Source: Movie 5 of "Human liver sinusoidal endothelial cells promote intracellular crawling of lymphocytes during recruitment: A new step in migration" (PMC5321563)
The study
The authors perfuse human lymphocytes over cultured monolayers of primary human hepatic sinusoidal endothelial cells (HSECs), the cells that line the liver's sinusoids, and use confocal microscopy to study the route lymphocytes take during recruitment.

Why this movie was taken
It is a live recording of lymphocytes on an HSEC monolayer stimulated with TNFα and IFNγ (in the flow assays, 10 ng/mL for 24 h). Lymphocytes were perfused continuously at a shear stress of 0.05 Pa. HSECs are prelabelled with CellTracker CMFDA, a cytoplasmic dye (green). Lymphocytes are prelabelled with CellTracker Violet BMQC, shown in false colour (red to orange-yellow). There is one panel, with both channels overlaid; a white box marks a region the authors wanted to point out. No junction or membrane marker is named for this movie. Stills from such a recording are published at 1-minute intervals, but the movie's own frame interval is not stated, and no clock or scale bar is printed.

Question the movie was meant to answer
How do lymphocytes move relative to the endothelial cells, and what, if anything, happens to the endothelial cytoplasmic signal around them?

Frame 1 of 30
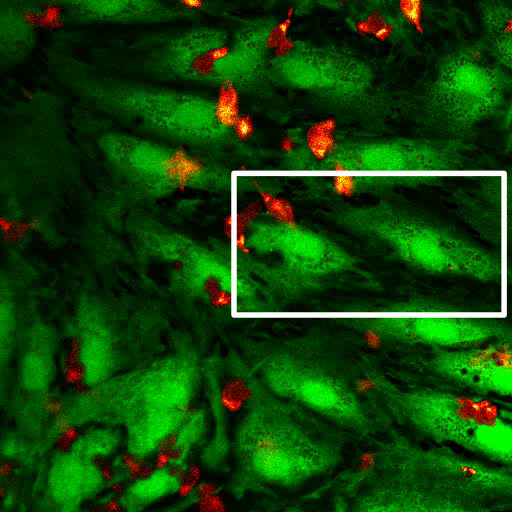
Primary human sinusoidal endothelial cells form a monolayer that TNFα and IFNγ have activated, while flow at 0.05 Pa, low as in liver sinusoids, carries lymphocytes across it. In other work, such cytokines raise endothelial ICAM-1, VCAM-1 and chemokines; lymphocyte integrins then mediate arrest and actin-driven crawling, before the cell crosses between endothelial cells or through one. CMFDA is trapped inside living cells, so it reports where endothelial cytoplasm lies and how thick it is. A lymphocyte that pushes into or indents that cytoplasm should displace the dye.

Recruitment is already well advanced. Many lymphocytes are on the monolayer, and several are elongated or carry thin processes, a polarised shape typical of adherent, migrating cells rather than freely flowing ones. The endothelial cells are spread and mostly spindle-shaped, brightest around the nucleus where they are probably thickest, with small dye-excluding puncta that are probably vesicles or lipid droplets. In the boxed region, one tapered lymphocyte abuts an endothelial cell body and others lie by its end. Elsewhere some lymphocyte signal blends with endothelial signal, while other lymphocytes sit in dye-poor gaps. One optical plane with no junction marker cannot tell whether these lymphocytes are above, below, between or inside endothelial cells; their paths and the dye's response will have to.

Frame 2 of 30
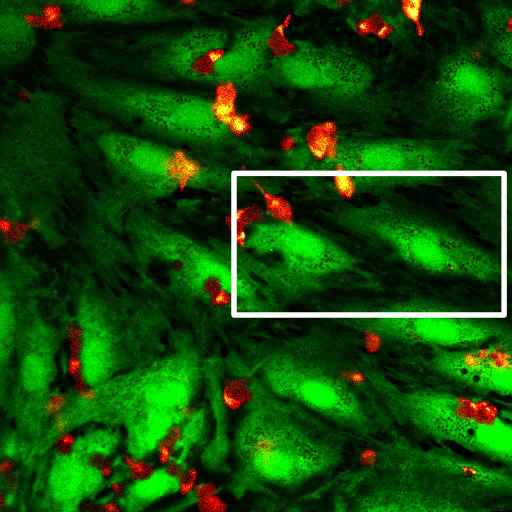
Lymphocytes are reshaping and shifting while staying attached, so over this interval they behave as adherent, motile cells rather than cells swept along by flow. The clearest case lies in the dye-poor strip between two endothelial cell bodies: lymphocyte signal has lengthened along the strip into a narrow band, with a dim tip leading a bright spot and a second piece behind, so this is probably two lymphocytes in file, the front one starting to move off. The rearmost piece overlaps the dye of a neighbouring endothelial cell. Actin-driven protrusion is the likely motor and the strip a path of low resistance, but it could be a junctional gap or just very thin cytoplasm, so this is not proof of paracellular crossing.

In the boxed region, the tapered lymphocyte keeps its thin process and its contact with the endothelial cell body. The endothelial cells hold their shape, and no new dye-free hole has opened beside it. CMFDA brightens by about a quarter at lower left but hardly at all in the box, which is more likely uneven focus than an endothelial response.

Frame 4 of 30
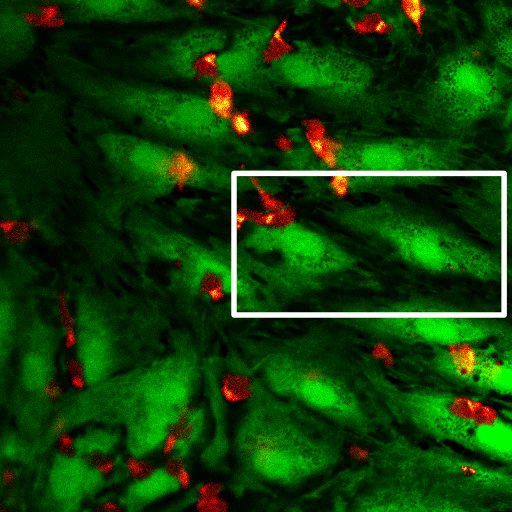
Lymphocytes are crawling independently, and the dye-poor strip between two endothelial cell bodies now looks like a preferred track. The two lymphocytes in it have separated into distinct bodies, the upper advancing along the strip behind a drawn-out process while the lower barely moves. Different behaviour in neighbours under the same flow argues for active motility rather than passive drift, probably actin protrusion with integrin grip along an easy path.

In the boxed region, a lymphocyte that had lain at the end of the endothelial cell crawls in between the tapered lymphocyte and the endothelial cell body, so the two briefly share one lobed outline. It then stretches along the body's upper margin with another lymphocyte following, while the tapered one stays in place. No dye-free pore opens there. Just outside the box, another lymphocyte sits in a notch in a neighbouring endothelial cell's bright body, where dye is almost absent; this looks more like indented cytoplasm than simple overlap. The wider CMFDA dimming and blurred puncta suggest a focus shift, not cytoplasmic loss.

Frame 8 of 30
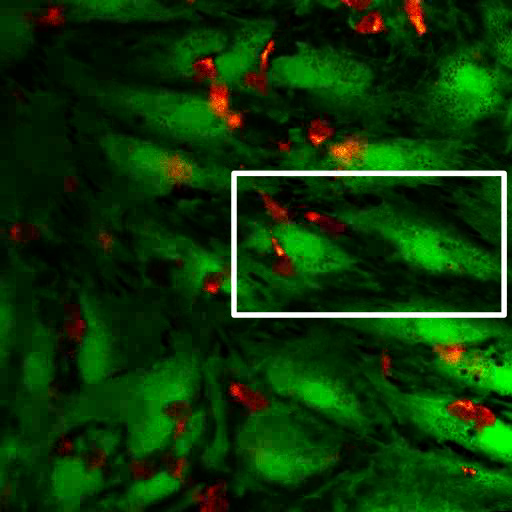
A lymphocyte parts the cytoplasm of the first boxed endothelial cell. The crowded contact resolves into three lymphocytes: the tapered one stays, one follows the cell's upper edge, and the third turns into the cell. Its front first bites a notch in the upper margin (frame 6), then it passes between the cell's end and its bright body toward a small dye-poor patch that was already there on the far side (7-8). CMFDA that had been continuous across this bridge falls to less than a quarter of its earlier level where the lymphocyte lies, with dye on both sides, and is back to about half by frame 8 as the narrow rear moves on. The cytoplasm has been pushed aside and is already returning; the lymphocyte could be inside the cell, beneath it or in a deep groove.

Both travellers have a broad, dim front and a narrow, bright rear, consistent with a leading protrusion and a uropod, and their divergence under the same flow supports active crawling. In the strip at lower left, the trailing lymphocyte catches up with the leading one. By contrast, a lymphocyte just above the box moves onto an endothelial cell and blends with its dye, suggesting overlap without clear displacement.

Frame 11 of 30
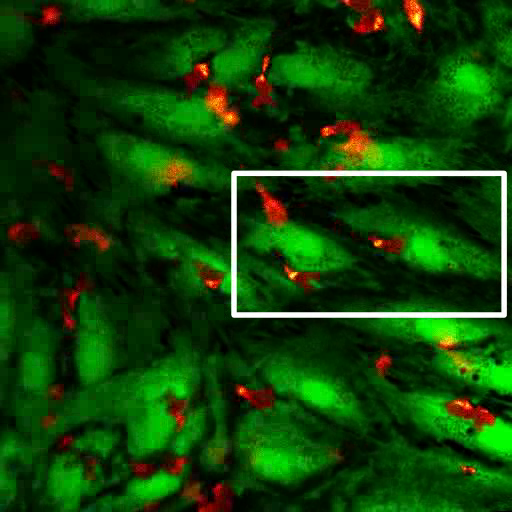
The first boxed endothelial cell closes behind the lymphocyte that parted it. CMFDA across the bridge between the cell's end and its body climbs through frames 9 and 10 and reaches its earlier level by 11, so this cytoplasm is soft and recovers within a few frames. The dye-poor patch that remains lies where one was present before the lymphocyte arrived, so it is not a wound left by it. That lymphocyte meanwhile swings its front around the cell's lower side and its rear follows.

The other migrating lymphocyte keeps its dim front and bright rear and advances by more than a body length across the dye-poor region, until its front reaches the second cell's bright body, where dye at the contact has already dropped to less than half. The tapered lymphocyte stays put. Just outside the box, the lymphocyte in the notch works deeper into its endothelial cell.

Above the box, one lymphocyte extends an arched front toward its neighbour, which spreads farther over the endothelial dye. Higher up, another pushes out a lobed front while its long rear process lags, probably still adherent.

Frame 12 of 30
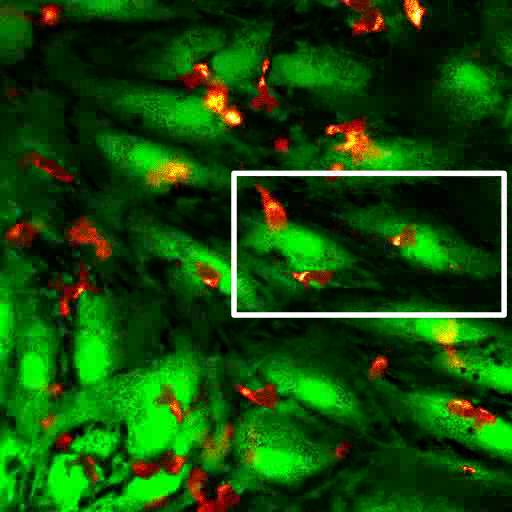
The boxed lymphocyte that had reached the second endothelial cell now moves into it, at the shoulder where the tapered end joins the thick body. Its bright rear advances and its dim front shortens into a compact lobe at the edge of the brightest dye. CMFDA there is cut into a notch, well below its earlier level although some mixed signal remains, so the lymphocyte is displacing cytoplasm rather than only lying over it. Whether it has entered the cell or pressed in from one face is not resolved.

The other migrating lymphocyte flattens and slides along the first endothelial cell's lower side, held between the body and a thin sliver of dye. The bridge it parted is continuous again. The tapered lymphocyte holds its place.

At the top of the gap between two upright endothelial cells at lower left, lymphocyte signal branches into several thin protrusions, probably the two touching lymphocytes that came up the strip. CMFDA at lower left nearly doubles while it dims on the opposite side of the field, so the plane has probably tilted or shifted and this is no endothelial response.

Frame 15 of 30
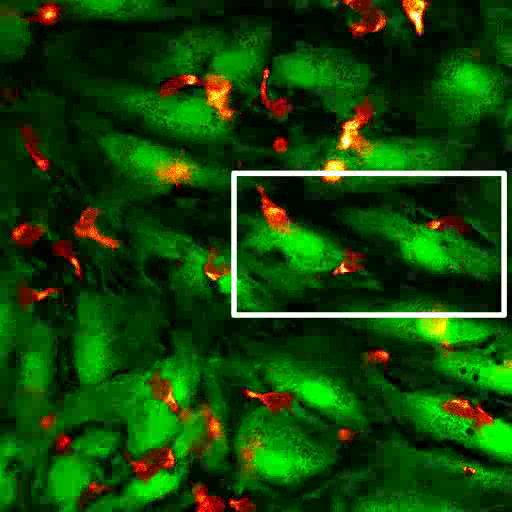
Two lymphocytes now cut through endothelial cytoplasm at once. In the box, the one at the second endothelial cell crosses its neck, between the tapered end and the thick body: its dim front emerges at the upper margin while the bright rear still lies between them (13), the rear follows (14), and both then move along that margin (15). CMFDA at the neck is nearly back to its earlier level as soon as the lymphocyte has passed. It avoids the bulky, probably perinuclear region but goes through the thinner cytoplasm beside it. Just outside the box, the lymphocyte that sat in a notch drives its front into its endothelial cell's bright body, where dye falls to about a third or less and the body is split in two by frame 15.

The other migrating lymphocyte reaches the tip of the first endothelial cell and spreads a ragged front into the dye-poor gap, while the tapered one stays put.

The branched signal at lower left resolves into two lymphocytes that separate, one heading left and the other upward. Divergence under shared flow again argues for active motility. CMFDA there dims abruptly while the opposite side brightens, so focus is likelier than cytoplasmic loss.

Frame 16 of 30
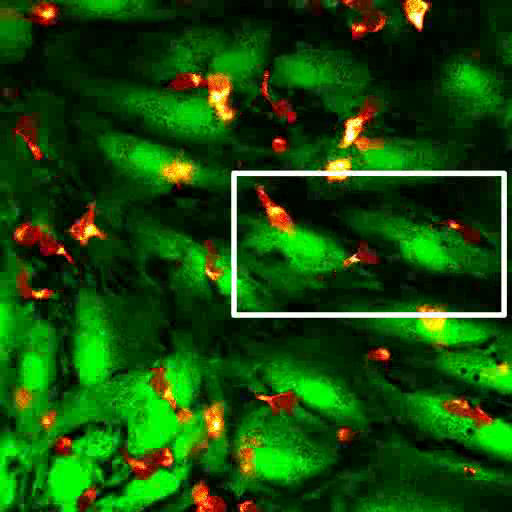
The lymphocyte in the neighbouring endothelial cell just outside the box is now stretched right across that cell. Its front emerges at the far margin while its bright rear still parts the body, with CMFDA on both sides of it. Cytoplasm is displaced along the lymphocyte's whole length and not only at one edge, which fits passage within or beneath the cell better than skirting it.

In the box, both migrating lymphocytes keep crawling without leaving a lasting mark on the endothelium. The one at the tip of the first endothelial cell pulls its narrow rear off that tip and advances into the dye-poor gap, its dim front pointing toward the second cell. The other rounds the second cell's upper margin, turning slightly downward. The bridge and neck they had parted are continuous, and the tapered lymphocyte stays anchored.

At lower left, the left-going lymphocyte swings its front upward while its bright rear barely moves, so the front probably steers before the rear releases. Its former partner advances until it touches another lymphocyte. CMFDA there rebounds as the opposite side dims, again pointing to focus, and a rounded lymphocyte that sharpens over one of these cells probably came into focus rather than newly arriving.

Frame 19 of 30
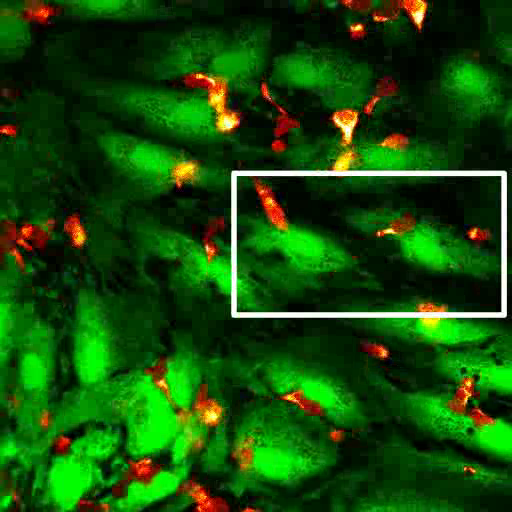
The boxed lymphocyte that was crossing the gap enters the tapered end of the second endothelial cell, so it has gone from one endothelial cell's territory into another's. CMFDA at the tapered end falls by about a third as the dim front passes (18) and has largely recovered by 19, when a new dark zone opens under the front at the upper shoulder, leaving a thin rim of dye beyond it. The thick body keeps its signal, so a focus change is less likely than displaced thin cytoplasm. An earlier lymphocyte crossed close to this place, so the neck may be an easy passage.

Just outside the box, the other lymphocyte finishes crossing its endothelial cell and moves into the dye-poor gap, drawing its rear out last. CMFDA closes behind it until the body is continuous again. This is a complete passage from one side of a cell to the other, though one plane cannot tell within from beneath.

The lymphocyte ahead in the box shortens into a compact form at the second cell's far end, and the tapered one lengthens but stays in contact. Above the box, touching lymphocytes separate: one crawls away trailing a thin rear, while another broadens its front.

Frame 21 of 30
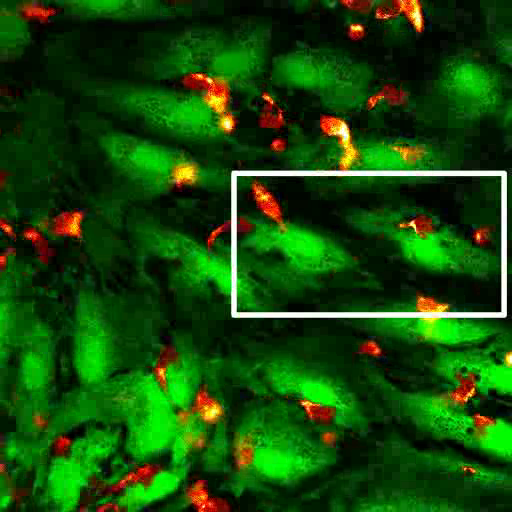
The boxed lymphocyte moves deeper into the second endothelial cell's territory, its front first and its bright rear drawn after it, until it fills a rounded dark zone at the cell's upper shoulder. CMFDA there is about a third of what it was, with a thin rim beyond the lymphocyte and a continuous thick body on the other side. Thin cytoplasm is being displaced while the bulky, probably perinuclear region is skirted; enclosure inside the cell is likely but unproven.

The lymphocyte that passed through the neighbouring endothelial cell pulls its long, curved rear free and enters the box, its dim front reaching the first endothelial cell's end. The cell it left shows unbroken CMFDA, so the split has healed within a few frames.

The tapered lymphocyte's body pulls back, narrowing its contact to a thin tether, so adhesion there is probably loosening. At lower left, the lymphocyte that had swung its front upward now retracts its long rear, supporting steering before rear release. Above the box, the broad-fronted lymphocyte bends and lengthens to one side while its rear remains against its neighbour.

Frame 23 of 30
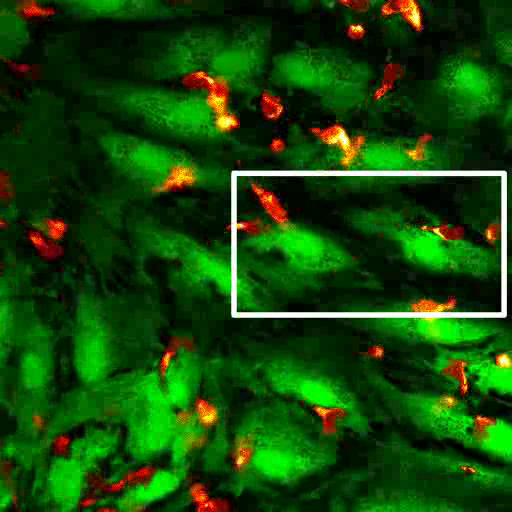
The boxed lymphocyte has crawled out of its dark zone and passes along the second endothelial cell's upper margin, its dim front leading and a stretched, bright rear trailing. The hole does not close at once: at frame 23 the lymphocyte has left it, yet CMFDA there is still less than half its earlier level, inside a thin rim. A void that outlasts the lymphocyte argues against simple masking of the dye by the cell lying over it; the cytoplasm was really moved aside and needs time to flow back. The thick body stays continuous.

The lymphocyte that came from the neighbouring cell straightens and then shortens its long rear while its front barely advances against the first endothelial cell's end, probably as uropod adhesions release. The tapered lymphocyte's tether has thickened as its body moves back toward the contact, so the loosening was temporary.

At lower left, another lymphocyte bends its front around an upright endothelial cell's tip while its narrow rear still hugs that cell's side. That cell keeps its outline, again favouring steering around thick cytoplasm.

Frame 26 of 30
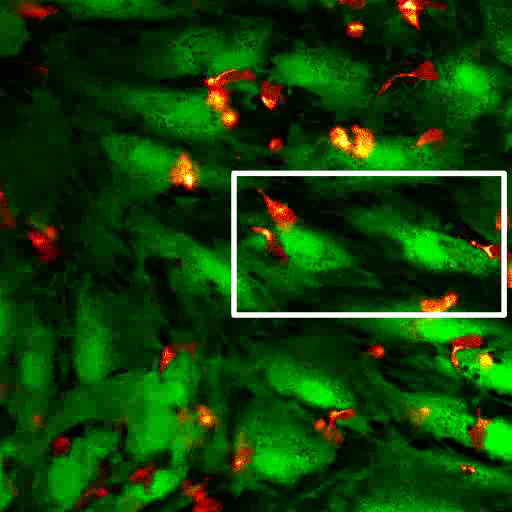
The first endothelial cell is parted a second time, at the same bridge. The lymphocyte that came through the neighbouring cell turns down between the first cell's end and its bright body; CMFDA there drops to about a quarter (25), with dye on both sides, and begins to return by 26 as its front reaches the old dye-poor patch. An earlier lymphocyte took the same route, suggesting a thin zone or other easy passage that successive cells can use. This lymphocyte has now displaced cytoplasm in two different endothelial cells.

The lymphocyte ahead has crawled along the second endothelial cell to its far end, and most of the dye has returned to the hole it left. The displacement was therefore transient here too, taking about two frames to recover after the lymphocyte had gone.

The tapered lymphocyte broadens at its contact but stays attached. Well above the box, a lymphocyte moves forward while its rear tip stays fixed, drawing the tail into a long thread, so the front is probably outrunning uropod release. Nearer the box, the bent, lengthened lymphocyte signal resolves into two compact, touching lobes, probably two cells rounding up.

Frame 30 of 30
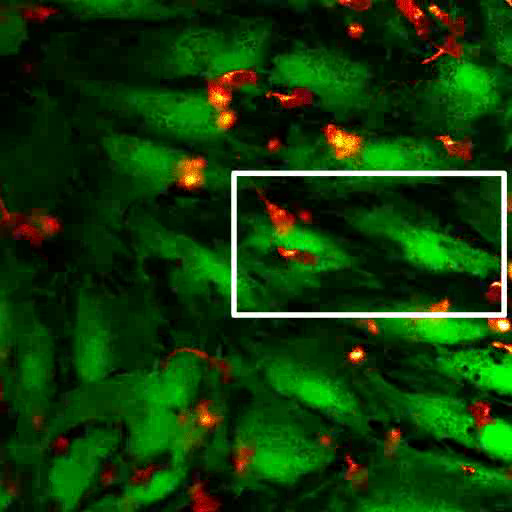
The lymphocyte that parted the bridge now pushes on into the first endothelial cell's bright body. It turns with its dim front leading into the body's lower part, and CMFDA, which had been continuous there, falls to about half and lies in bands above and below it, like a short tunnel. Behind it the bridge refills to most of its earlier level. Thick cytoplasm is thus not an absolute barrier, and displacement stays local and reversible. Dye on both sides favours a position within the cell; a place beneath it or a deep groove remains unresolved.

The second endothelial cell keeps continuous CMFDA after its lymphocyte leaves, showing no lasting hole. That lymphocyte probably turns downward around the far end, because its rear thread leads into the signal that then appears below. The tapered lymphocyte stays attached, and a small round lymphocyte-labelled body appears beside it in the last frame only.

Well above the box, the threadlike tail shortens as its tip slides after the advancing body, supporting delayed uropod release. At lower left, a lymphocyte's front rounds the endothelial tip, stretching its rear into a thin arc.

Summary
Cytokine-activated HSECs hold lymphocytes under low shear while the lymphocytes crawl in diverging directions, so active motility rather than drift dominates. Times are frame numbers, as no interval is given. By frame 8, two boxed lymphocytes leave the persistently attached tapered one, each with a dim, broad front and a bright, narrow rear. One cuts through the first endothelial cell between its end and its body (6–8); CMFDA there falls to less than a quarter and is restored by 11. The other follows the upper edge, crosses the gap and passes through the neck of the second cell (11–14). The first then crosses the gap (16), enters the second cell (18–19), fills a dye-poor hole at its shoulder (20–21) and leaves it (22–23); most of the dye returns by 25. A third lymphocyte, at first notched into a neighbouring cell just outside the box, splits that cell (15–17), leaves as it closes (18–21), parts the first cell at the same bridge (25) and ends in a tunnel-like zone in its body (29–30). Probably actin drives the fronts and delayed adhesion release lengthens the rears, while soft endothelial cytoplasm yields and recovers.

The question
The movie largely answers this. Lymphocytes crawl over long paths, and at least two go from one endothelial cell into another, displacing dye in both. CMFDA drops where the lymphocyte lies, with dye on both sides, and returns within a few frames. Two things argue against mere masking: a lymphocyte overlapping a thick cell at the lower border of the box leaves its dye almost unchanged, and the hole in the second cell briefly outlasts the lymphocyte (23). In the paper's companion recording with TNFα alone, dye was displaced much less: about 4–7% of the endothelial area under moving lymphocytes lost over 40% of its dye, against about 24–28% here. That is one recording per condition. The pattern fits crawling inside endothelial cells, but one plane without a membrane marker cannot exclude movement beneath them or in a deep groove. No entry pore, no crossing of the monolayer in depth and no lasting hole was seen. Large side-to-side swings in CMFDA brightness (12–21) reflect focus.

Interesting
First, different lymphocytes use the same passages: the first cell's bridge (6–8 and 25) and the second cell's neck and shoulder (12–14 and 18–21). A thin zone, local adhesion molecules or a track left by the first cell could guide them. Confidence is moderate that the routes repeat, low for the cause. Mapping many tracks against ICAM-1, junctions and cell thickness would test this.

Second, lymphocytes mostly pass through thin cytoplasm beside the thick, probably perinuclear region, yet one splits a bright body (15–17) and one tunnels into another (29–30). Thickness or stiffness may steer without forbidding entry. Confidence is moderate for steering, low for the cause. Labelling nuclei and endothelial actin, then softening the endothelium, would help.

Third, adding IFNγ may be what lets lymphocytes move endothelial cytoplasm aside. In brain endothelium, the chemokine CXCL10 promotes transcellular T-cell migration through caveolin-1 and ICAM-1 (PMC12047051), and CXCL10 is typically IFNγ-induced, so a similar signal is possible here. Confidence is low, as nothing in the movie reports it. Blocking CXCR3 or depleting endothelial caveolin-1 while counting dye displacements would test it.

Fourth, the tapered lymphocyte keeps contact throughout, even when reduced to a tether (21) that later thickens (23). It could be a different subset or held by strong integrin contacts. Confidence is high for persistence, low for cause. Subset labelling and integrin blockade would distinguish these.

